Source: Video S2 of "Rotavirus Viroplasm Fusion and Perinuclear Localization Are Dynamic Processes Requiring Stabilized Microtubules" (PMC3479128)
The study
The authors infect cultured monkey kidney cells with rotavirus and study viroplasms, the cytosolic inclusions where the virus replicates. They follow viroplasms during infection and test the role of microtubules, motor proteins and viral proteins.

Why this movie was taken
It is the live-imaging counterpart, with a second viroplasm marker, of a similar movie using NSP5-EGFP. MA104 cells stably expressing NSP2-EGFP (a viral protein that is a viroplasm component) were infected with simian rotavirus SA11 at 25 viroplasm-forming units per cell; no drug treatment is mentioned. Single panel, shown in greyscale; bright signal is NSP2-EGFP. Confocal microscope, 63x objective, 37°C, 5% CO2. The caption gives 5 to 24 hours post-infection at one frame per 20 min, but the file has only 22 frames, fewer than that implies, so the real time of each frame is unsure. No clock is printed. Yellow arrows were added by the authors to mark sites of interest. Scale bar 10 µm.

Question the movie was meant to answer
How do individual viroplasms behave over the course of infection, and do their number, size or position change?

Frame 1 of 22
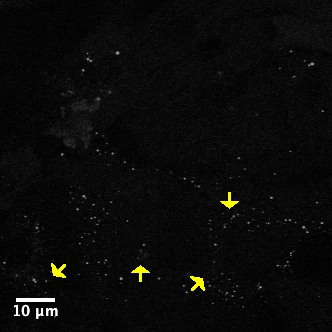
Rotavirus has already built many small replication factories in these MA104 cells. NSP2-EGFP concentrates in at least a hundred separate puncta, most about half a micrometre across and a few nearer one micrometre. A faint, even haze still fills the cells around them, probably the dispersed NSP2-EGFP that has not yet condensed.

In other work, NSP2, an RNA-binding octamer, is spread through the cytosol of uninfected cells. It condenses with NSP5 once infection supplies that partner (PMC8561643), and the resulting viroplasms gather the viral polymerase VP1 and core protein VP2. There the RNA segments are copied and packaged into new particles, which then bud into the adjacent ER. The reporter is made by the host cell, so brightness reports where NSP2 gathers rather than viral protein synthesis alone.

The high dose, 25 viroplasm-forming units per cell, probably seeds many factories per cell, consistent with this early, dispersed state. Some puncta lie in loose arcs around dark, punctum-free areas that may be nuclei, though cell outlines are not visible. The hazy patch beside one group could be a rounded or damaged cell.

The experiment asks whether these factories stay separate, grow by recruiting protein, fuse, or move through the cytoplasm, perhaps along microtubules. One frame cannot distinguish these, and a single optical plane may miss puncta above or below it.

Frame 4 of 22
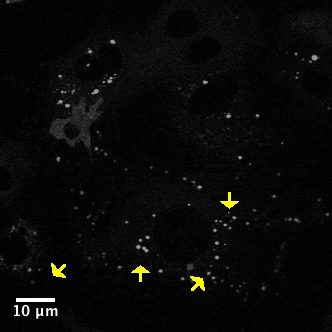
The viroplasms appear to be shifting from many small factories toward fewer, larger ones. Around the two dark nuclei above the hazy cell, several NSP2-EGFP puncta brighten and reach about 1 µm or more, while tiny ones persist beside them. Around the large nucleus between the arrows, bright factories now line both sides, including a cluster of five.

Growth could come from recruiting more NSP2 and NSP5, from fusion, or both. Touching and elongated pairs suit fusion, since viroplasms behave as liquid-like condensates in other work, but no merger can be followed at this frame spacing. The apparent fall in number after frame 2 is less certain: nuclei have come into view while puncta elsewhere blur, so the focal plane has probably shifted. Clustering beside the nucleus may partly reflect that too.

The hazy patch now looks like a thin, branched cell with diffuse NSP2-EGFP and no clear puncta, so I would drop "rounded"; it may be uninfected, though damage remains possible.

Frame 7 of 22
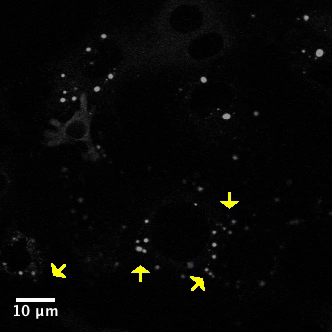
Viroplasms are consolidating by fusion and by drawing in free NSP2. Beside the large nucleus, two members of the five-factory cluster move into contact, then appear as one larger, elongated body, leaving four. I read this as a probable merger, though overlap in one optical plane could look similar. Around the paired nuclei above the branched cell, the small satellites next to two large factories mostly disappear while the large ones become rounder, as expected if liquid-like droplets absorb neighbours and relax under surface tension.

Recruitment shows in the cytosol: dispersed NSP2-EGFP around the large nucleus falls by about half, and by more in a second cell with one oval nucleus. There, two factories on either side of the nucleus grow from about 1.1 to 1.5–1.7 µm. A neighbouring cell with diffuse signal, two dark nuclei and no factories keeps most of its dispersed pool, so bleaching alone does not explain the loss. The largest factory, at the edge of the field, is now about 2 µm across.

Contact seems to matter: a row of three along the other side of the large nucleus stays separate. Fading of the dispersed puncta elsewhere looks like defocus, so I would not count it as loss. The branched cell retracts and reshapes its processes, so it is probably alive, and still forms no clear viroplasms.

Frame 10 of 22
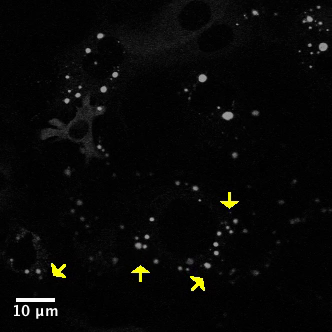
Viroplasms keep coarsening, probably through both fusion and recruitment. At the lower edge of the large nucleus, beside the oblique arrow, two or three small neighbouring factories draw together and are replaced by one brighter body. The total NSP2-EGFP signal there is almost unchanged across the event, as expected if the small bodies merge rather than one leaving the plane. The earlier merged factory in the four-member cluster stays single and has become nearly round, which makes chance overlap less likely, while the row of three still remains separate.

The two factories on either side of the oval nucleus grow to about 2 µm and nearly 3 µm along their long axes, with few visible neighbours to absorb. Their cytosol is already largely cleared of dispersed NSP2-EGFP, so newly made protein probably feeds them, though mergers out of plane are possible. The larger is still oval, so its relaxation may be slow or constrained.

The giant at the edge of the field shows two dark spots in frame 9, which may be pockets that exclude NSP2-EGFP. New puncta near it could be new assembly or a focus change. The branched cell extends a side process, and a punctum brightens over it. It may therefore contain a viroplasm, unless a neighbour overlaps.

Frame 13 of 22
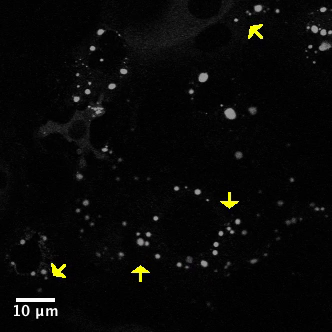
Growth by recruitment now seems to outpace fusion. The largest factory by the oval nucleus passes 3 µm along its long axis, and its partner and the factory by the new arrow also enlarge without a visible merger. The two by the oval nucleus gain more than a third in area. A small factory beside the partner brightens rather than shrinking, so large droplets are probably not simply draining their neighbours, although focus also affects brightness. Around the large nucleus, the four-member cluster and row of three hold their arrangement, and the body formed in the probable second merger stays single.

The giant at the edge of the field appears as a clear ring in frame 11, solid again by frame 12. It showed two dark spots at frame 9, so a real pocket that excludes NSP2-EGFP, moving in and out of the optical plane, is plausible. By frame 13 it becomes irregular as sizeable factories appear close to it, which could mean merging, deformation or overlap.

Factories in the cell above the branched one shift together by 2 to 3 µm, pointing to movement or reshaping of the cell rather than individual transport. Factories at both ends of the cell around the large nucleus also begin to move inward, by about 1 to 1.5 µm. The branched cell narrows again; the punctum over its process becomes a patch of streaks lying along the scan lines, as several bodies moving during the scan would appear.

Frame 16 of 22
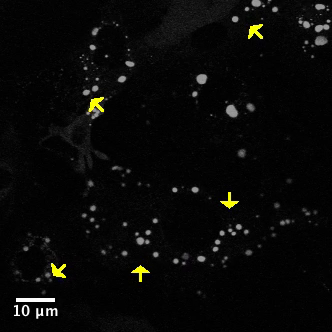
The infected cell around the large nucleus is narrowing and carrying its viroplasms with it. Factories at its two ends move inward by about 1.5 µm each, and those farthest along its tapering end by more, while those beside the nucleus hardly shift. Movement that increases with distance from the nucleus fits contraction of the whole cell better than separate transport of each factory.

At the upper end of the branched cell, the streaky patch of NSP2-EGFP resolves into a tight group of rounded, touching bodies, partly hidden by the new arrow, so these probably are viroplasms. Which cell holds them is unclear, and no completed merger is visible. Beyond the branched cell's lower process, a bright factory and its small companions shift outward by several micrometres and become an elongated body clear of the process tip. They therefore probably belong to a neighbouring cell. In the cell above, the lower factories again shift together, by about 3 µm, fitting cell reshaping.

Coarsening elsewhere has slowed: the two giants by the oval nucleus gain only about a fifth in area. The upper one rounds up, while the lower lengthens to about 3.5 by 2.6 µm. The four-member cluster and row of three persist, so proximity alone does not ensure fusion. Several factories by the upper arrow enlarge, and many around the large nucleus sharpen, so refocusing explains part of the change.

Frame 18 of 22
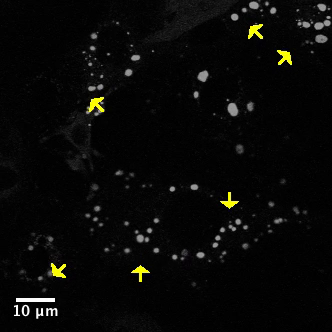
The infected cell around the large nucleus continues to draw in, carrying its viroplasms with it. Factories toward both ends move inward by about another micrometre, more at the extreme tip, while those beside the nucleus keep nearly the same arrangement. Such coordinated motion again fits cell contraction, perhaps a late effect of infection, better than transport of each factory along microtubules.

Fusion is not finished, because several pairs now stand in or close to contact. Two neighbours at the cell's tapering end touch and form an elongated body, two small ones beside the downward arrow meet, and a pair above the branched cell is separated by a narrow gap. The four-member cluster and row of three persist, and no merger is visible in the partly hidden group above the branched cell.

By the oval nucleus, the upper giant turns angular, while the lower stays elongated without clear growth. Crowding or cytoskeletal force may be deforming the upper one, or it may have become less fluid; a change of plane is also possible. In other work, large late viroplasms are less spherical and exchange NSP5 more slowly than early ones (PMC8561643). The giant at the edge of the field again contains small dark spots, possibly pockets excluding NSP2-EGFP. The branched cell loses its clear side process and keeps reshaping.

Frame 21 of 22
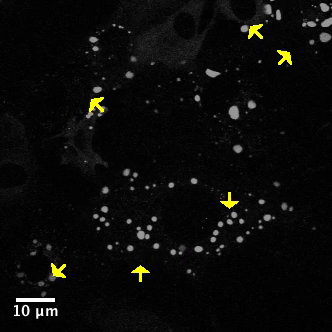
Fusion is active in several cells at once. Beside the downward arrow, two small viroplasms form one elongated body, then round up, while the NSP2-EGFP signal around them barely changes. This is the movie's clearest merger and fits liquid-like droplets relaxing under surface tension. A touching pair above the branched cell and another at the tapering end of the contracting cell also become single bodies. So do two small factories just below the giant at the edge of the field, beyond the lowest arrow in that area. The four-member cluster and row of three remain unmerged.

The cell around the large nucleus keeps contracting, its ends drawing in by about 2 to 3 µm, which may help press factories together.

Above, diffuse NSP2-EGFP cytoplasm with dark nuclei and no clear viroplasms, in view since the early frames but shrunk to a narrow strip by frame 18, spreads back over its neighbours by about 5 µm. It is probably uninfected, lacking the NSP5 needed for condensation. Factories along its edge shift and elongate, and the upper giant is drawn into a wedge, so the advancing cytoplasm may be squeezing its neighbours. Small puncta sharpen around the giants; some were already faint blurs, and nearby larger factories dim in the same frame, so a focal shift is likelier than new assembly.

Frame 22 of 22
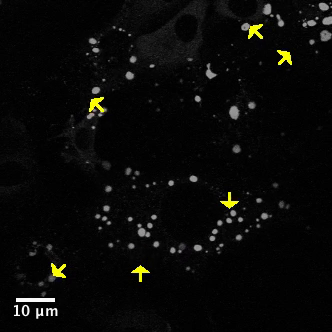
The infected cell around the large nucleus keeps drawing in while its viroplasms stay separate. Factories at both ends shift inward by another 0.5 to 0.8 µm with their arrangement preserved, again fitting cell contraction. The body formed in the merger by the downward arrow remains round and single, and the crowded four-member cluster still does not coalesce.

The upper giant by the oval nucleus bends into a crescent with a knob on one end. A small factory may be joining it, or local force may be stretching it. The diffuse cell has not visibly advanced further, which weakens my idea that it is squeezing this giant directly. Beside the upper arrow, an elongated factory near the edge of the diffuse cytoplasm becomes a necked, two-lobed body, through stretching or contact with a neighbour. Dark spots recur in the giant at the edge of the field and one appears in the factory by the upper arrow, supporting pockets that exclude NSP2-EGFP.

Overall, viroplasms became larger and probably fewer, through fusion and likely recruitment; focal shifts make counts uncertain.

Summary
Rotavirus builds replication factories in these MA104 cells by condensing NSP2-EGFP, together with viral NSP5 (known from other work, PMC8561643), into viroplasms. The caption places the movie at 5 to 24 hours post-infection, but only frame numbers are reliable. In frame 1, infected cells hold at least a hundred scattered puncta, mostly about 0.5 µm across, over a dispersed NSP2-EGFP haze. By frames 4 to 7, larger viroplasms lie beside nuclei, and two members of one cluster probably merge. The dispersed pool falls by half or more in infected cells but not in an unaffected diffuse neighbour, supporting recruitment into viroplasms. A second probable merger follows by frame 10. The two viroplasms flanking one oval nucleus grow with few visible mergers, the larger passing 3 µm in length by frame 13; growth then slows. From about frames 10 to 13 onward, the cell around the large nucleus draws in and carries its viroplasms inward. The distance between factories at its two ends shrinks from about 56 to 43 µm by frame 22. Over frames 18 to 21, at least four touching pairs become single bodies, the clearest rounding up as liquid-like droplets would. By frame 22, one giant has deformed into a crescent. Cells with diffuse NSP2-EGFP form no clear viroplasms and are probably uninfected, or not yet visibly infected.

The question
The movie answers it partly. Size is clearest: viroplasms grow from about 0.5 µm to 1–3 µm (frames 1, 7, 13). Number probably falls, and fusion contributes, with the best mergers over frames 18 to 21 and probable ones by frames 7 and 10. Focal shifts and a single optical plane prevent reliable counts, and small puncta persist or reappear late. Position changes from scattered to more closely gathered around nuclei (frames 1, 7, 22), but the later inward motion, greatest far from the nucleus, fits cell contraction, and refocusing may explain some early clustering. Individual transport is not resolved. Without drug treatment, the movie cannot show whether microtubules or motors drive any of this.

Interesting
1. Some close neighbours never fuse: the four-member cluster persists from frame 7 to 22, while other touching pairs merge within a frame or two. Membrane, cytoskeleton or surface properties may keep them apart. I am confident they persist, not why. Test with z-stacks, ER and microtubule markers, and correlative electron microscopy.

2. Infected cells differ in how far their viroplasms coarsen: the cell with the oval nucleus has a few giants, while the cell around the large nucleus keeps many of about 1 µm. Infection timing, viral dose or NSP2-EGFP level could set this. Confidence is moderate, because cell borders are unclear. Test with whole-cell volumes, a membrane marker and varied dose and reporter expression.

3. Late viroplasms may change internally: one giant becomes angular, then crescent-shaped (frames 18, 22), and dark spots recur in the giant at the edge of the field from frame 9, once as a ring (frame 11). In other work, larger late viroplasms are less spherical, recover more slowly after photobleaching and resist dissolution (PMC8561643). Here they could be stiffening, be under force, or contain pockets that exclude NSP2. Confidence is low to moderate. Test with photobleaching recovery at early and late times in the same cells, super-resolution imaging of NSP5, VP2 and RNA, and acute cytoskeletal drugs.

